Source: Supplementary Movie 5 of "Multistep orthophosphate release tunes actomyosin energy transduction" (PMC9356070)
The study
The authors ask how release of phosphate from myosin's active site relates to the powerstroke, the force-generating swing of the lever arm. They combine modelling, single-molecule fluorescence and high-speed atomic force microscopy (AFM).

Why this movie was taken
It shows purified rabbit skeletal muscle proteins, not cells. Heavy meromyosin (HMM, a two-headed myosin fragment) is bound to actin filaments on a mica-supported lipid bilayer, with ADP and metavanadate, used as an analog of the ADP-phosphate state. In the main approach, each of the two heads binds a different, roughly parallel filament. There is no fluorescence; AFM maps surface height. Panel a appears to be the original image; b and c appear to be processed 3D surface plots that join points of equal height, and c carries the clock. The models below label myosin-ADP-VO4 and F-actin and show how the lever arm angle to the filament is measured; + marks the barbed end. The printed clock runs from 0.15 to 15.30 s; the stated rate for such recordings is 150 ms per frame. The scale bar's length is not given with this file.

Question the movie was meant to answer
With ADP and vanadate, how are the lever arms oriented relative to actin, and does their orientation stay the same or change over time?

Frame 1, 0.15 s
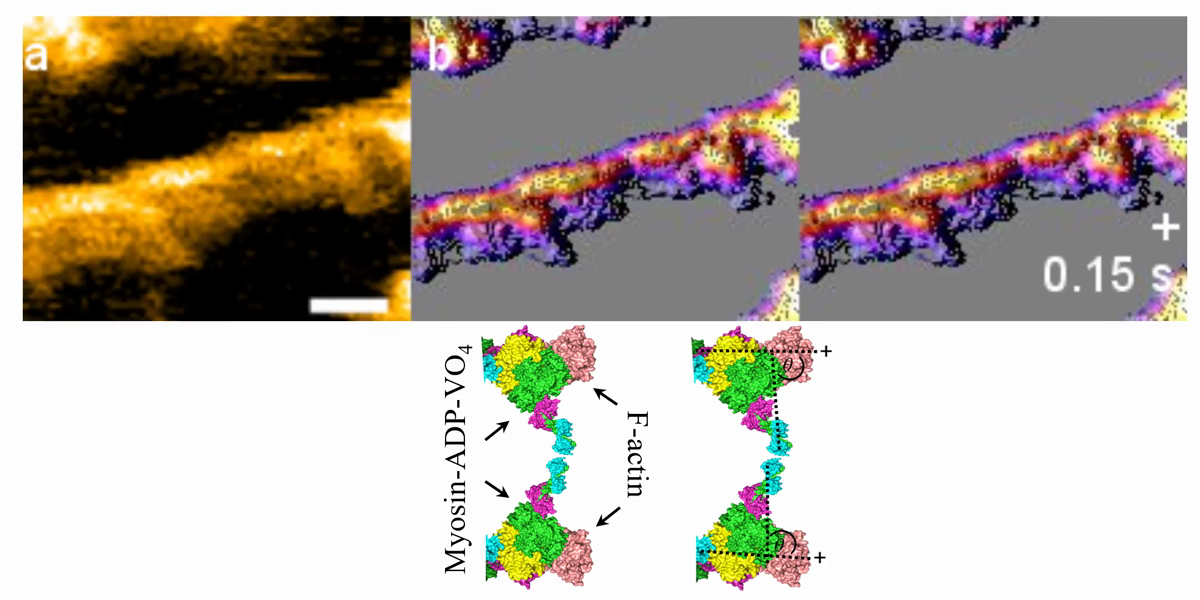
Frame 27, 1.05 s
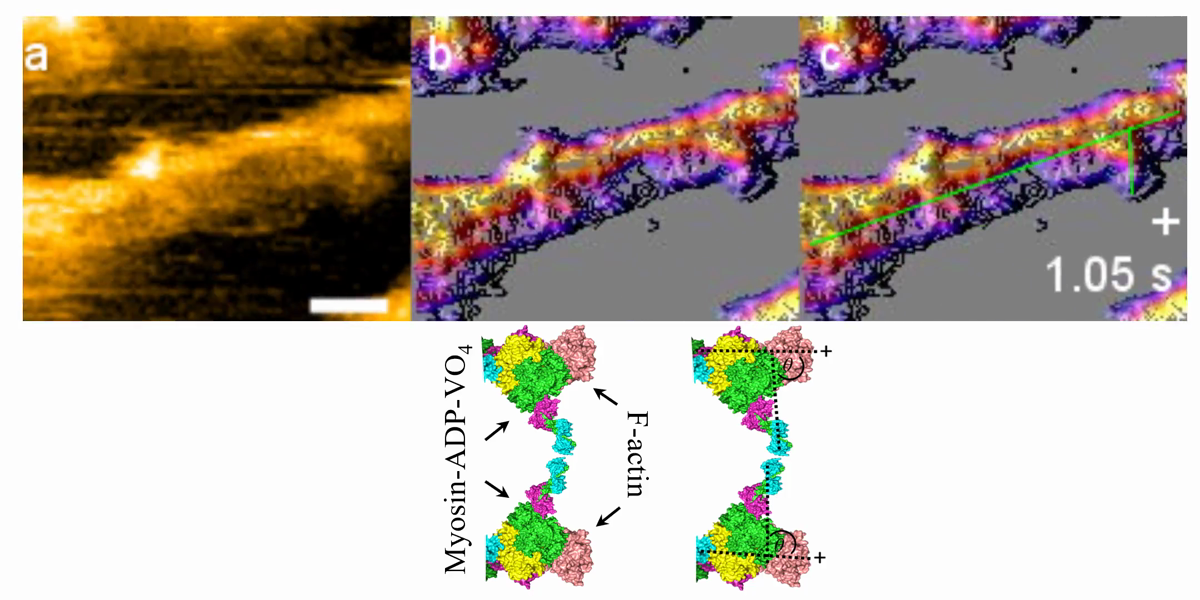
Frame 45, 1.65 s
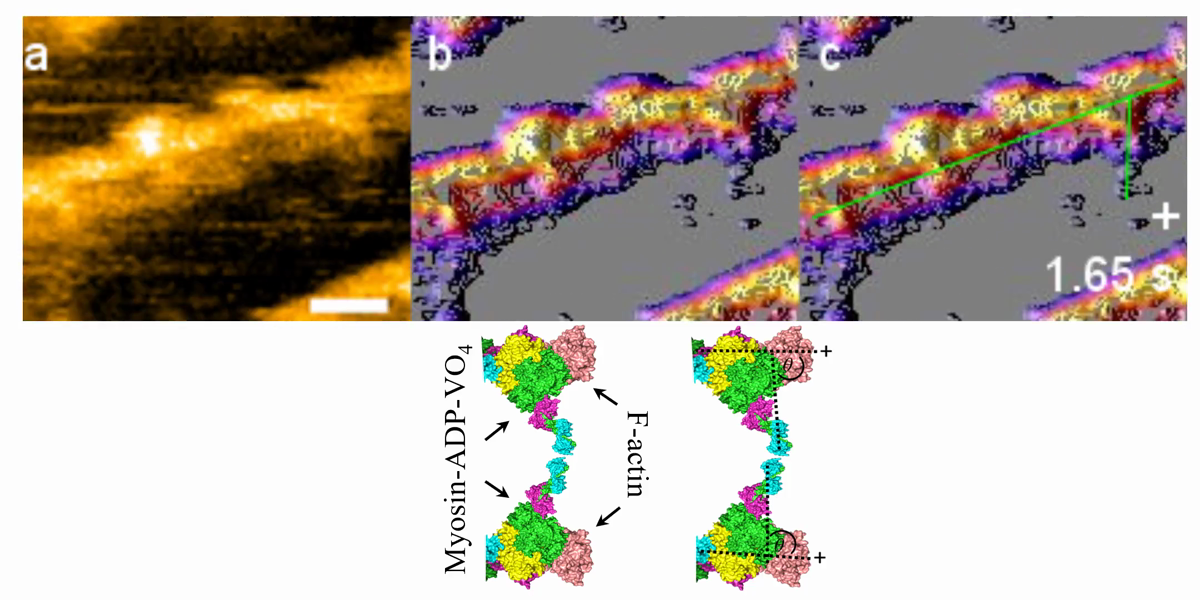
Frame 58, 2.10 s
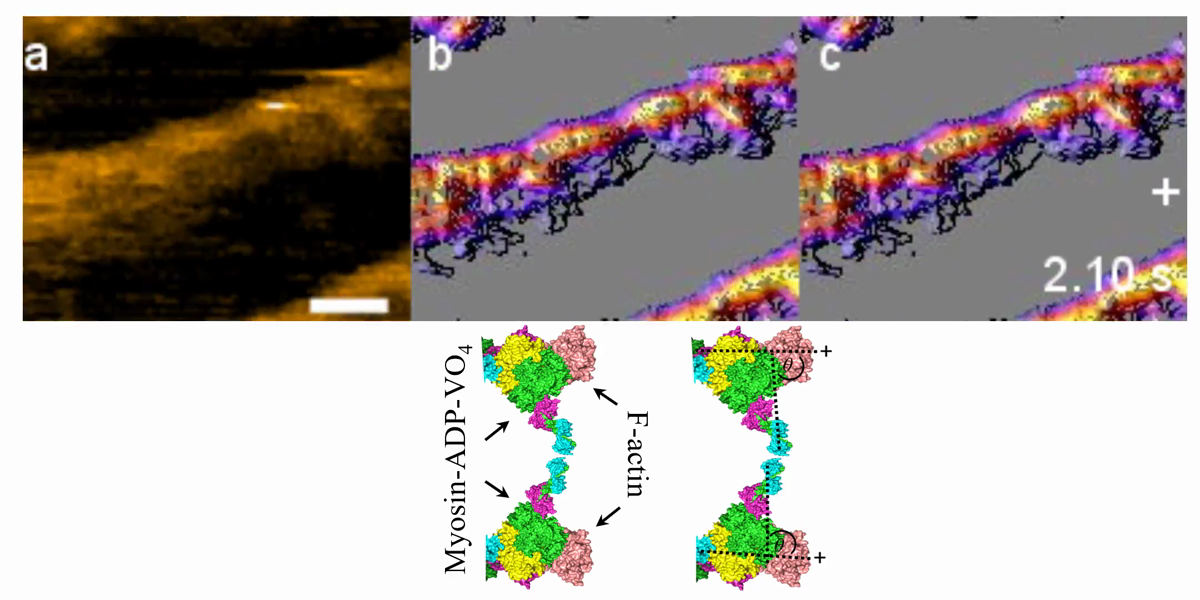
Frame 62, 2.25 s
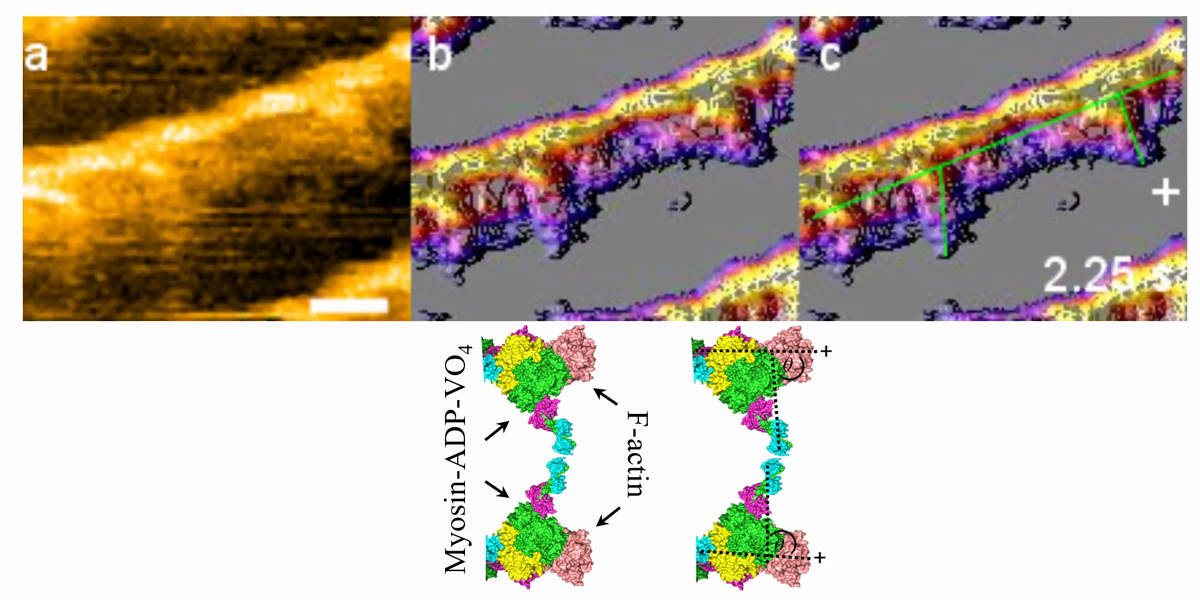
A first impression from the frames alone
Heads and the actin crests may share one spacing, as if myosin uses helical target sites. Seen in frames, by eye: the third and middle heads on the neighbouring filament stand about 1.2-1.3 scale-bar lengths apart (for example 7.35, 11.55 and 12.60 s). The middle head and the head nearest the barbed end are roughly twice that apart. The two marked levers on the first filament at 2.25-2.40 s are also about 2.4-2.6 bars apart. In clean scans (0.15, 1.80 and 2.25 s) the bare actin ridge shows tall crests at about 1.2-1.4 bars. Established knowledge: the two actin strands cross about every 36 nm, so sites facing the same way recur at that spacing. Inference: on a surface, heads may be confined to sites facing the partner filament. That would explain the reused third-head site, and the crests would give an internal ruler although the bar length is not given. Few heads are present, so chance agreement is possible.

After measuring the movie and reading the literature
Myosin heads share actin's helical repeat
In one atomic force movie, three myosin heads on an actin filament stand about one and two helical half-turns apart, close to the repeat of the filament's own crests, though why they choose those sites was not tested.

First, what could not be tested. The cause needs the direction each bound subunit faces, raw heights, and many filaments; the movie offers none. The phase test was not repeated elsewhere, and Movies 4 and 15 were not measured.

Actin is a two-stranded helix whose strands cross every 36-37 nm. Sites facing one way therefore recur once per half-turn. The first reader suspected that heads and crests share this spacing.

With the supplement's scale I reduced the movie to 102 scans, straightened the filaments and averaged. On the neighbouring filament, 2 of 2 head intervals are near one and two repeats: 39.3±1.6 nm (later 37.7±2.3) and 70 nm. The second is 7.5 nm short of two 38.75 nm repeats, and its outer head is clipped by the frame. The third head disappears for about ten scans and one returns with its spacing changed by 1.6 nm (one event).

The crests are real. On the first filament they repeat every 38.75-39.0±0.3 nm in scans 23-35 with even/odd correlation 0.96. They slant across the filament like a helix and are 6-8 times stronger than background, which still carries a faint similar period. On the neighbouring filament most masked fits give 38-39.5 nm, but scans 36-58 give 41.5-43.5.

Phase is the sharper test. Nine of nine selected placements fall in one third of the crest cycle, away from the crest (R 0.86, nominal p 0.001; p 0.004 at fixed 36 nm). The selection was post hoc, the placements may not all be separate molecules, and in scans 36-58 the same near-side heads lie closer to a crest if 36 nm is imposed. Spacing alone arises by chance in 5% of random triplets.

Elsewhere the support is thin: heads near 40 nm apart in one panel of Movie 12 (ADP), weak signs in Movie 13, a weak 37 nm ridge repeat in Movie 16, and no clean repeat in the other panels.

The source text, legends and figures I saw do not report this; Supplementary Fig. 15 was not opened. The crest repeat is known from high-speed AFM (36.8±4.3 nm), and target zones every 38.7 nm from muscle tomography. What may be new is reading heads and helix together on one unregulated filament. Seen: matching spacing, and likely a preferred phase. Untested: that facing the partner filament or the surface is the reason. The authors' head coordinates and raw heights would settle it.

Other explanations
1. Chance with few heads. For: 5% of random triplets fit; the second interval is inexact. Against: phase clustering and Movie 12a. About 20%.
2. Crests are noise or a fixed image pattern. For: background strip fits 40.5 nm weakly (R2 0.36). Against: ridge amplitude 6-8 times larger, recurs as the ridge crosses the field, slanted. About 3%.
3. Crests are rows of bound heads. For: heads overlie parts of the ridge. Against: smooth slanted pattern remains with heads masked. About 5%.
4. Cooperative HMM binding sets the spacing. For: HMM is reported to bind cooperatively. Against: an empty slot lies between two heads. Not tested directly; about 5%.

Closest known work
Nearest opened: PMC4337605, high-speed AFM of actin, half pitch 36.8±4.3 nm from crest peaks. Same: crests as a ruler. Differs: no myosin spacing in the passages read.
PMC2936580 (opened): insect flight muscle, strong heads confined to target zones once per 38.7 nm. Same: helical target zones. Differs: fixed muscle with troponin and a filament lattice.
PMC5071871 (opened): HMM binds actin cooperatively; no half-pitch registry in the passages read.
PMC10370000 (not opened; abstract): myosin-5 steps of 36 nm.
Steffen et al. 2001, 'Mapping the actin filament with myosin': seen only as a reference in PMC2936580; from memory it maps single-head binding in zones at the actin repeat. Not opened; it may leave little new.
Left as new: heads and crests read together on the same unregulated filament in live scans.

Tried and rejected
Results that went against or failed:
- Scans 36-58 period 41.5-43.5 nm; phases there spread 0.41-0.91 (free) or sit at 0.87-0.97 (fixed 36). Few crests remain after masking, but this is a real disagreement.
- Unmasked scans 60-69: 46.8 nm, with the far-side blob included.
- Upper filament lever-side band, scans 0-21: no clean period.
- Movie 12 panel b: neighbour distances 52-62 nm; panel c early: 44-47 nm on the low side, none on the ridge; panel c late: autocorrelation negative. Clock digits overlie parts of these panels.
- Movie 13 panel b: low side autocorrelation -0.02, upper side -0.14 at 40 nm and 0.17 at 76; panel c none. Movie 16 panel c: no ridge or low-side autocorrelation peak, 0.05 at 43 nm on the upper side, large particle in view.
- Extrapolating crest slope to predict exact head positions agreed for two heads but not for those on the other side, so only centre-line phase is reported.
- First attempt to load all frames ran out of memory.

